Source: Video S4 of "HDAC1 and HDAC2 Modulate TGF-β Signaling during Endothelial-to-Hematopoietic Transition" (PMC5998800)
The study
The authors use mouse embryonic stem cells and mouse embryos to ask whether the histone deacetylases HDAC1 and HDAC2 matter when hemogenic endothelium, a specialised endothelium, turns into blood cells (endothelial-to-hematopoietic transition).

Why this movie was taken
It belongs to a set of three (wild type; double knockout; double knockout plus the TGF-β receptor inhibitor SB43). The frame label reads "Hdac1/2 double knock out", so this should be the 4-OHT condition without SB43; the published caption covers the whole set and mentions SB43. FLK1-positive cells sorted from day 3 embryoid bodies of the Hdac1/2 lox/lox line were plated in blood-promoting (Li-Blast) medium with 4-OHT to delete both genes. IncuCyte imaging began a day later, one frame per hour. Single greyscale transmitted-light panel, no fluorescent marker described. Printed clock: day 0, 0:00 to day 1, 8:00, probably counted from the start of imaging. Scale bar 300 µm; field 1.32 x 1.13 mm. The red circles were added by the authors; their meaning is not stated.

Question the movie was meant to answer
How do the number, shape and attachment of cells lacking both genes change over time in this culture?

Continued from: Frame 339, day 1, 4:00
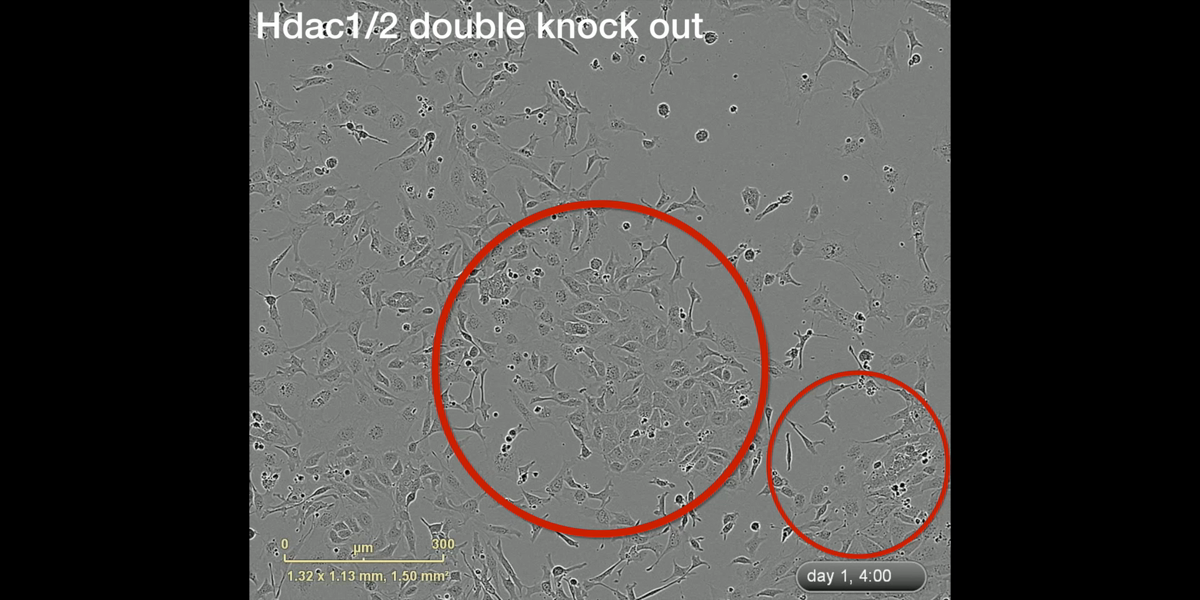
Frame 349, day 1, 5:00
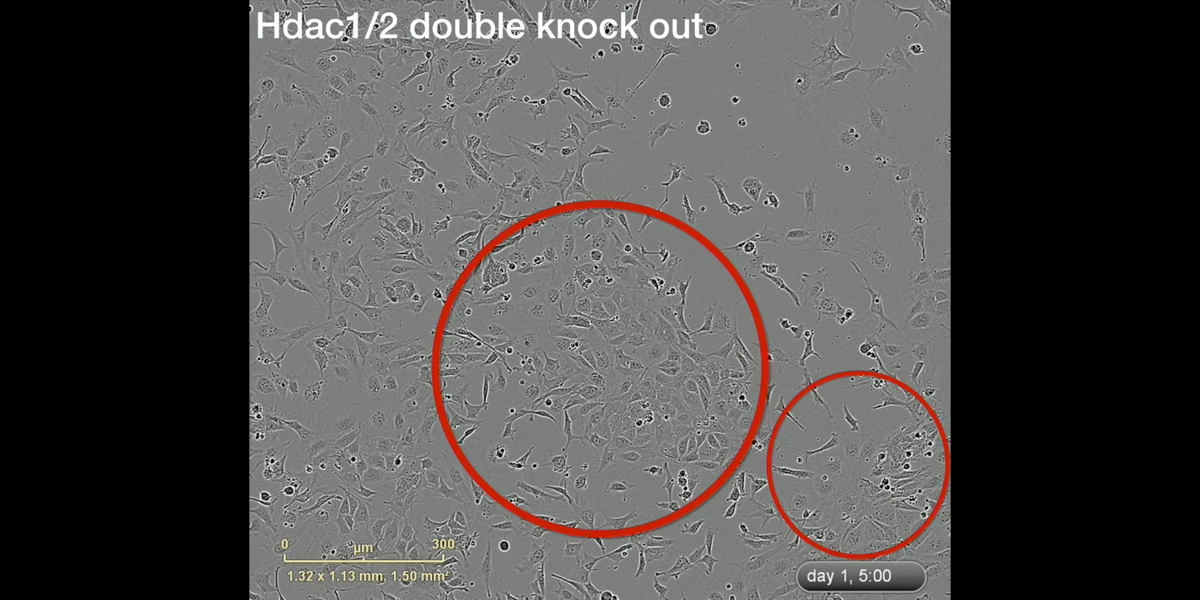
The mutant layer keeps its junctions while single cells at its edges contract and round up. At the upper right of the main circle, star-shaped cells with long processes at 4:00 are largely replaced by dark, knobbly bodies. Actomyosin contraction with blebbing, as in apoptosis, could cause this, although retraction before respreading is possible. The chain of refractile bodies has collapsed into one uneven knot on the same broad, granular cell, which fits debris lying on or being taken up by that cell. A new chain of unequal round bodies stands near the lower right edge; fragmentation or reversible rounding could produce it.

At the upper layer's left edge, the raised granular clump of several cells has drawn in its outline and become a compact mound, as expected if the whole group is contracting together.

The lower sheet has no obvious new hole. Its lower right cells now form a clearer cobblestone patch with fewer refractile bodies, as expected if neighbours kept or remade contacts after debris left. The small group on the sheet persists without clear growth, and the isolated cells above remain single. Local rounding therefore continues, but blood expansion is still unsupported, and one hour cannot show whether death is accelerating.

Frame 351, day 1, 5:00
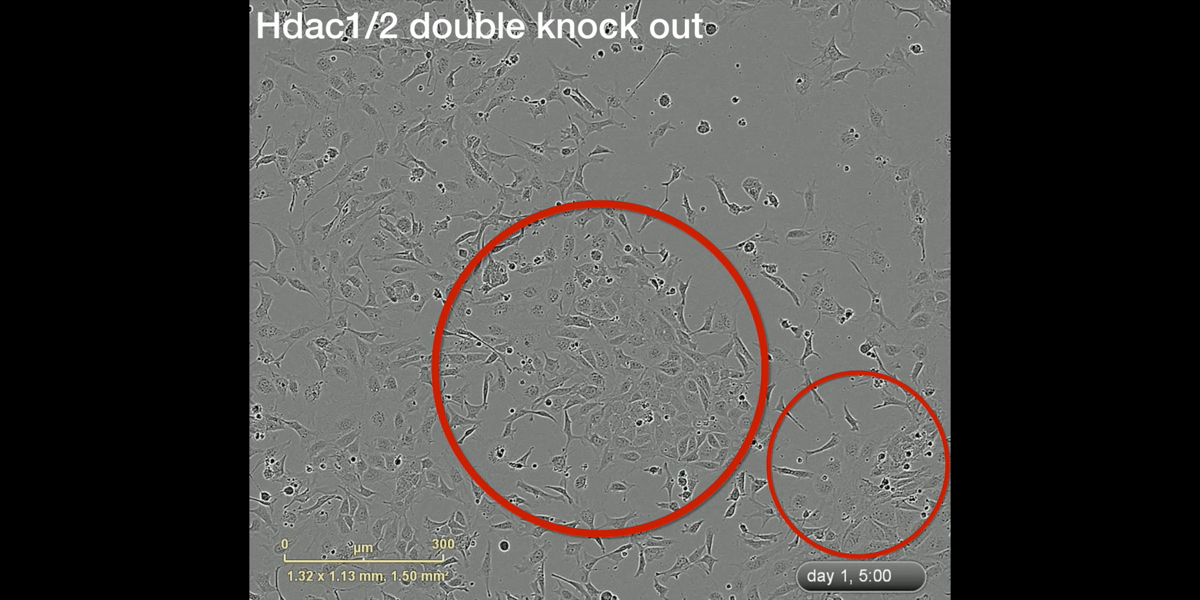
No biological time has passed: the clock still reads day 1, 5:00 and the same hourly image is held, so the unchanged cells say nothing about whether contraction, division or death has slowed.

The held image does show that the surviving cells differ in how they are attached. Besides the closely packed sheet and the spindle cells, several broad, flat cells with coarse granules stand apart in the upper left of the main circle and in the open area above and to its right. In fibroblasts, losing HDAC1 and HDAC2 derepresses the cell-cycle inhibitor p21 and can stop division, so some of these cells may be arrested or stressed. Vacuolated but healthy cells, or an ordinary non-endothelial lineage, could look the same. The wild-type culture of the same set also contains broad, granular flat cells, so this shape cannot by itself be assigned to the deletion, and p21 or lineage markers would be needed to identify the cells.

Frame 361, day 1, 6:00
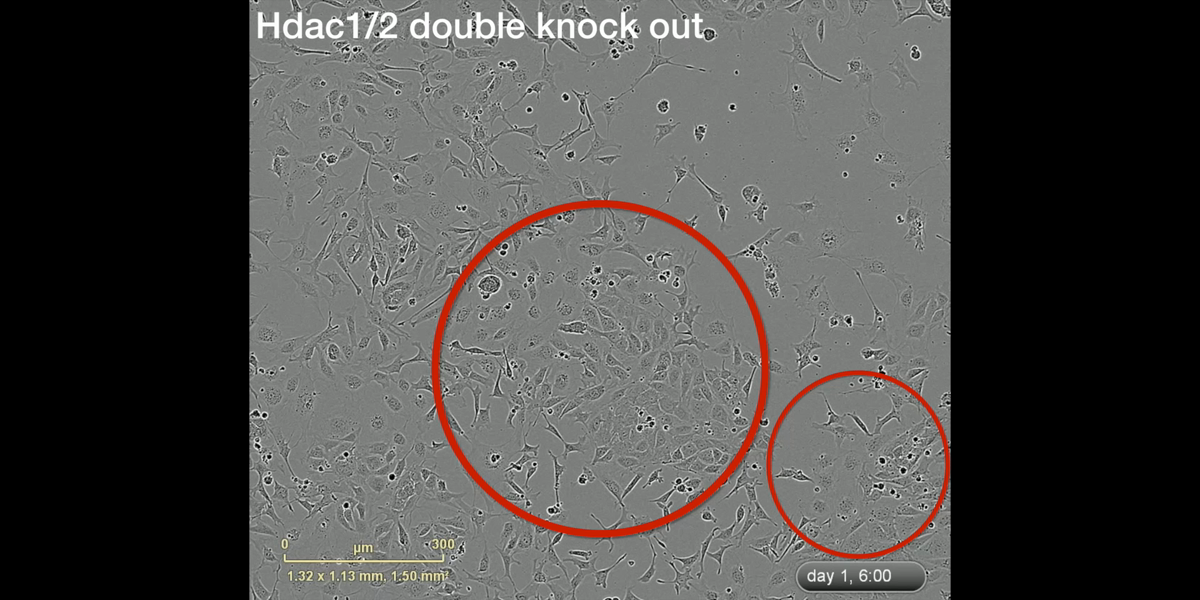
The mutant cells still round up and respread in both directions, so adhesion remains dynamic rather than collapsing. In the upper left of the main circle, the compact granular mound has finished rounding into a large, refractile ball. This mound is the clump of several cells that has been drawing together since about 23:00, so the ball is probably a small island that has contracted and let go of the matrix, with cells still stuck to one another, rather than one giant cell.

Just right of the main circle, an elongated cell has given way to a knobbly string, consistent with blebbing or retraction. Near the lower right edge, spiky, elongated cells now share the site of the chain with a few remaining round bodies, so some cells probably respread while others did not.

One isolated round cell above now has two lobes, which could be late division or blebbing. The lower sheet stays cohesive. On the smaller circle's island, about ten refractile round bodies have stayed since 4:00; several are 12 to 15 µm across, close to the size of round blood cells in the wild-type culture. They lie loosely rather than in a packed cluster, so short-lived progenitors or dying cells both remain possible, and blood expansion is still unsupported.

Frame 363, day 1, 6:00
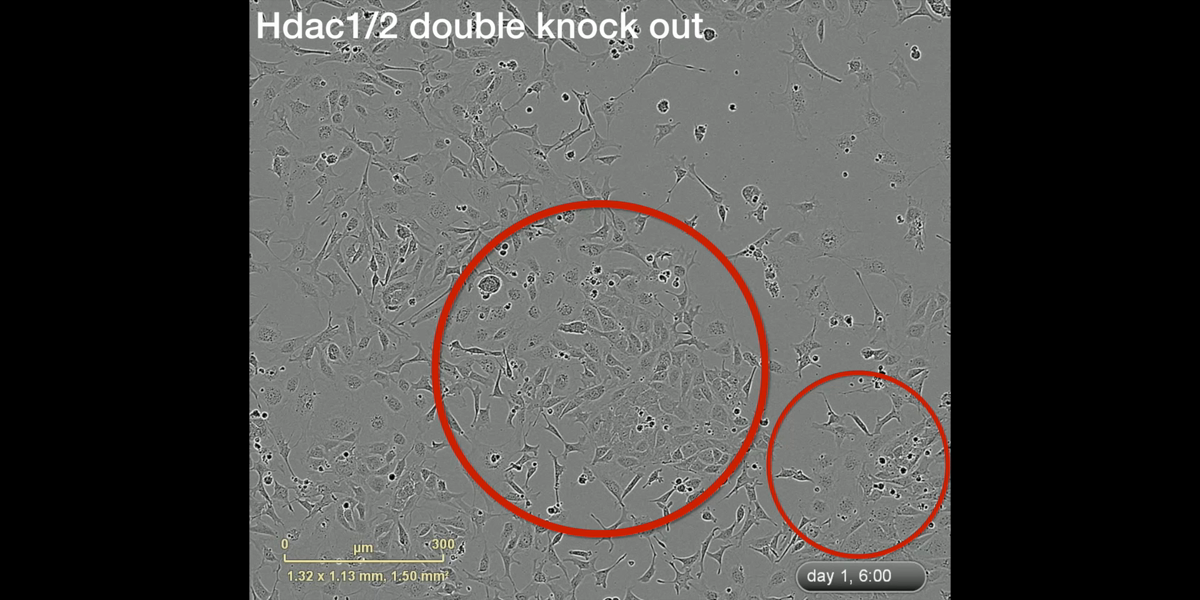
No biological time has passed: the clock still reads day 1, 6:00 and the same hourly image is held, so the unchanged cells say nothing about whether rounding, division or death has slowed.

The held image does help with the large, refractile ball in the upper left of the main circle. Against the scale bar it is roughly 35 µm across, about twice the width of the isolated round cells above the circle, with a coarsely granular interior and smaller round bodies at its lower edge. Its size and its origin in a clump of several cells make a compacted aggregate much likelier than a cell in mitosis or a single polyploid cell. The wild-type culture of the same set contains similar granular patches and balls, so the behaviour is not peculiar to cells lacking HDAC1/2. The attached bodies could be blebs, fragments or neighbours. Without a nuclear stain its cell number and DNA content cannot be settled, and it gives no clear support for blood formation.

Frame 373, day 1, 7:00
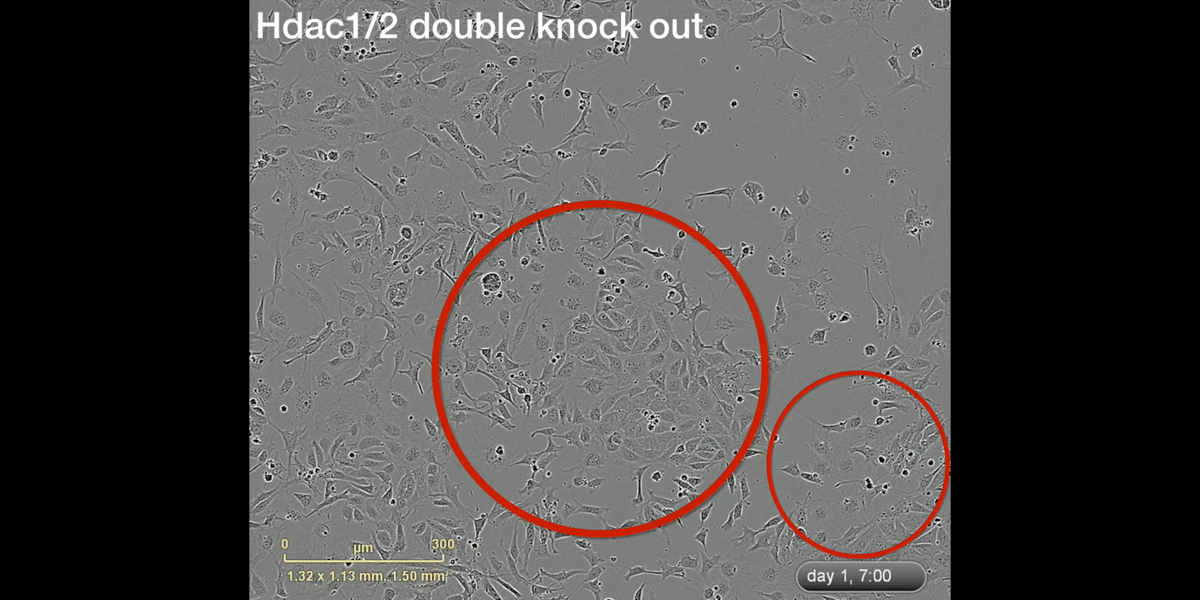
The mutant cells are still pulling together and respreading, and the layer stays attached. Inside the main circle's left edge, the long, thin cells of 6:00 have given way to shorter spindle and triangular cells gathered into a denser group. Crawling, rear retraction and new cell-cell contacts would explain this within an hour, with no need for division.

The large ball persists as a compact sphere and has not respread, with the small bodies at its lower edge now more distinct; cells or blebs shed from a compacted aggregate would fit. Just right of the main circle, the knobbly string has gone: a spread, granular cell with refractile bodies at its corners and a spiky attached cell stand near its place. Respreading is therefore as good an explanation as fragmentation, though neighbours could have moved in. The two-lobed isolated cell has not separated into two and is now an uneven group of bodies, so late division looks less likely than blebbing.

The lower sheet remains cohesive with only a small group of uneven refractile bodies, and the round bodies on the smaller circle's island have not multiplied, so sustained blood output is still not apparent.

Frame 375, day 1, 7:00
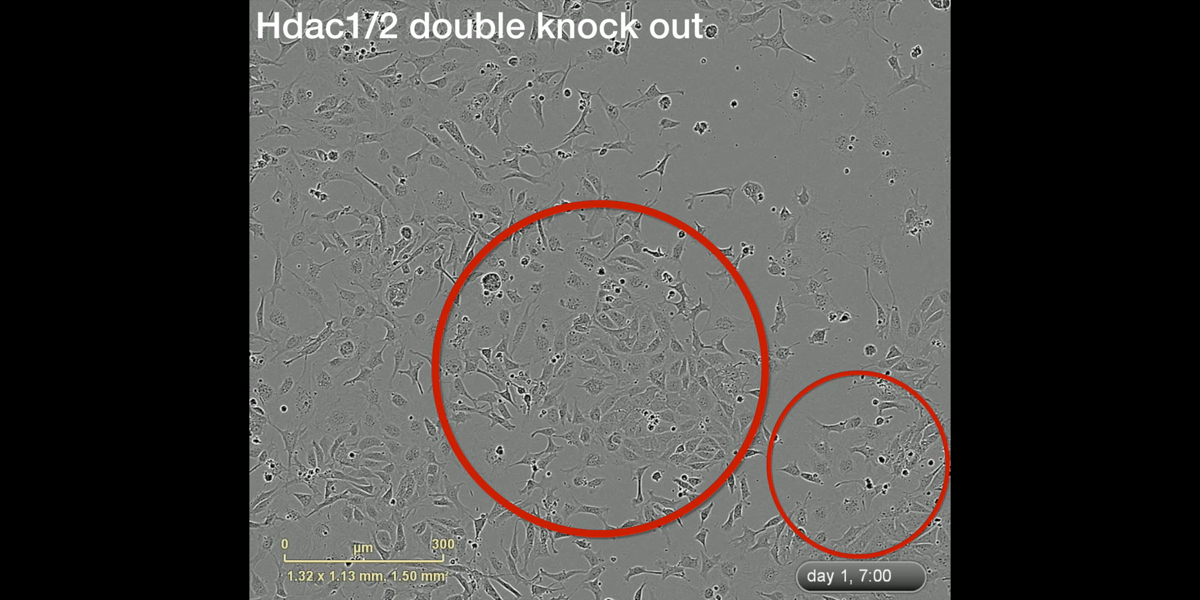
No biological time has passed: the clock still reads day 1, 7:00 and the same hourly image is held, so the unchanged cells say nothing about whether migration, division or death has slowed.

The held image does show how firmly much of the lower sheet is still spread. In transmitted light, thicker and rounder cells stand out more strongly, and most cells in the middle of this sheet are faint, so they are probably thin and well anchored to the matrix. A patch at its lower right has crisper, lens-shaped cells, which may be thicker or more tightly packed, yet they remain joined side by side. Cells entering the blood transition would be expected to thicken, round up and loosen from their neighbours. Here the strongly refractile bodies are few, small and unequal, so the sheet looks mostly retained in an endothelial-like, adherent state, although without lineage markers its identity and any block in transition remain inferences.

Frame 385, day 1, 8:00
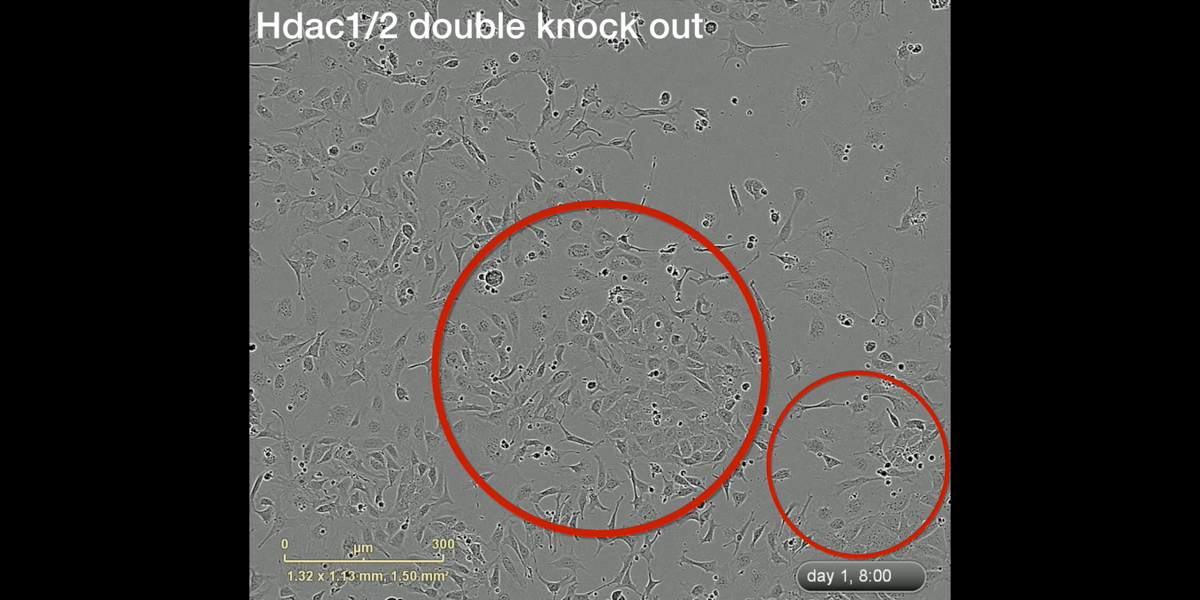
The mutant layer is still remodelling without releasing a visible crop of blood cells. Inside the main circle's left edge, the dense group of 7:00 has spread within an hour into elongated cells reaching toward the lower sheet, so crawling and matrix adhesion still work. Outside its upper right edge, a long spread cell has apparently shortened into a compact rod and a star-shaped one into a thin remnant, consistent with contraction and retraction.

The large ball stays compact, with more small bodies around it, which fits blebs, debris or cells shed from a contracted aggregate. Near the upper layer, granular cells now carry or lie beside uneven refractile bodies, probably local death. A single round cell has appeared on the sheet; division, death or early transition could explain it. On the smaller circle's island, roughly ten round bodies have lasted since 4:00 to 5:00 without forming a packed, growing cluster.

Over these 32 hours, the ground occupied by cells rose from about a quarter to about 70% of the field and most cells stayed adherent, while round cells formed no expanding clusters. The wild-type culture of the set shows grape-like clusters of uniform round cells at these clock times, so blood emergence or the survival of its products is impaired here. Lineage and death markers in this culture would be needed to distinguish a block from delay or death of emerging progenitors.

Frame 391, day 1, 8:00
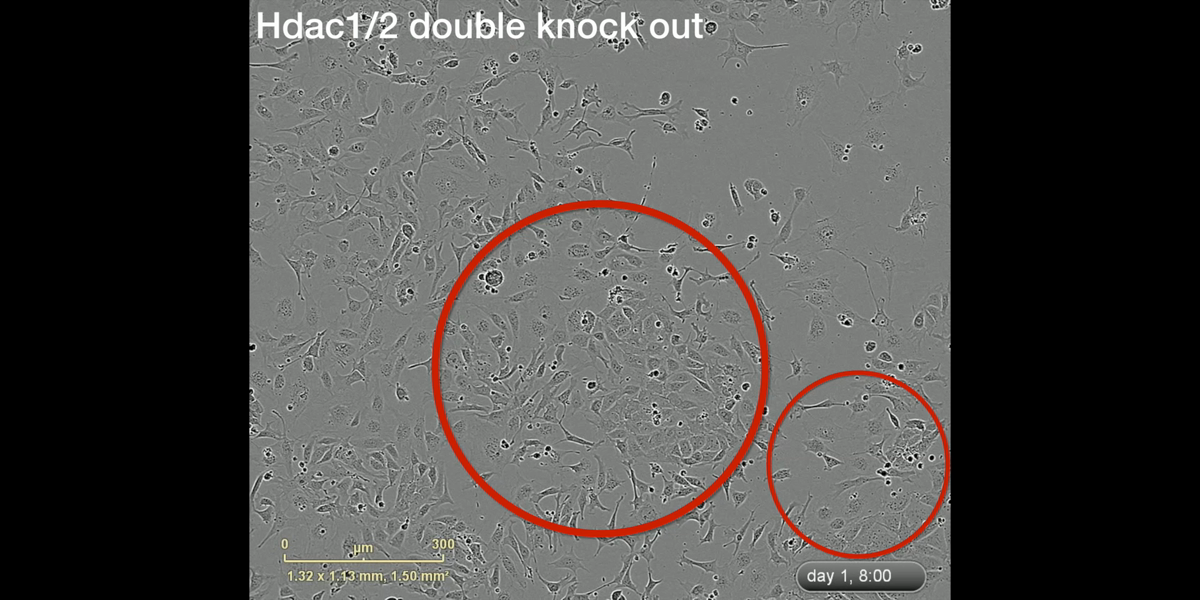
No biological time has passed: the clock still reads day 1, 8:00 and the same hourly image is held, so the unchanged cells say nothing about whether migration, division or death has stopped.

The held image does raise a point about how this layer may deal with dying cells. Near the top of the lower sheet, a broad, granular cell has refractile round bodies within its outline, and a knobbly cluster of unequal bodies lies on cells beside it. The granular cell could itself be dying and blebbing, or a loose fragment could be resting on it. It could also be engulfing a dying neighbour, since endothelial cells elsewhere can take up apoptotic bodies. If so, visible debris would understate death, and the well-covered sheet would not prove that few cells are lost. A focus series or death marker would be needed to decide. The uneven sizes still give no clear support for emerging blood progenitors.

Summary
FLK1-derived hemogenic endothelium normally spreads as a cohesive sheet, then loosens its junctions and matrix contacts, rounds up and releases blood progenitors. HDAC1/2 help silence genes, so the deletion may disturb that switch, survival or division. At day 0, 0:00 the culture held scattered spindle and star-shaped cells, small islands and single round cells. By 21:00 cells occupied a little over half of the field, up from about a quarter, probably through division, perhaps with late spreading and immigration; transient round pairs at 15:00 and 17:00 fit mitosis. Crawling cells bridged the upper layer and lower sheet, pausing around day 1, 0:00 and closing further by 3:00. Several small groups and single cells contracted into granular balls or clumps, and some flattened again hours later. From 4:00 to 8:00 uneven refractile bodies, probably local death, became conspicuous in places, and about ten round bodies stayed loosely on the smaller circle's island. The lower sheet stayed cohesive, and no round-cell cluster packed together and expanded. In conditional ES cells, 4-OHT removes both proteins and viability is lost within about four days (PMC12448893); this movie ends a little over two days after 4-OHT. Deletion, residual protein and cell identity cannot be seen here.

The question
The movie answers partly. Ground occupied by cells rises from about 26% to 71% of the field between day 0, 0:00 and day 1, 8:00, with about two thirds of the gain by 21:00. Shapes remain mixed: flat, closely apposed sheets, spindle and star-shaped cells, and broad granular cells, which the wild type also contains. Attachment predominates throughout; rounding is local and sometimes followed by likely respreading. Round cells are present from the start but form no packed, growing population. In the wild-type movie of the set, by contrast, uniform round cells lie in grape-like clusters at day 1, 4:00 and these are larger by 19:00; with the TGF-β receptor inhibitor, small round-cell clusters appear by about 10:00. So blood output is impaired in this field. A companion double-knockout culture with a caspase-3/7 reporter points to death as part of the cause: positive spots rise from 3 to about 110 by day 1, 4:00, against 4 to about 40 by day 1, 2:00 in a slightly larger wild-type field. The present frames alone cannot separate a block from delay, death of progenitors, or loss of floating cells from focus.

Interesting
1. A group of several cells at the upper layer's left edge drew into a raised clump from about 23:00, became a compact mound by day 1, 5:00 and a ball about 35 µm across at 6:00. A similar ball left of the circle flattened again at 1:00, and the wild type has such patches too. Small islands may contract as a unit through actomyosin tension while keeping their junctions. Confidence: high that the ball came from a clump, low on cause and fate. Test: nuclear and membrane reporters, with myosin inhibition.

2. About ten round bodies stay on the smaller circle's island from day 1, 4:00 to 8:00; several are 12 to 15 µm across, close to wild-type round blood cells, but they do not multiply. They may be progenitors that emerge and die, or dying sheet cells. Confidence: moderate for persistence, low on identity. Test: CD41 with annexin V or caspase reporter in the same field.

3. Round cells in the open area above the main circle stay single for most of the movie; one becomes lobed at day 1, 6:00 and looks like uneven bodies by 8:00. They may be arrested, dying or non-adherent without neighbours. Confidence: high for no expansion, low on state. Test: annexin V, EdU and CD41, compared with wild type.

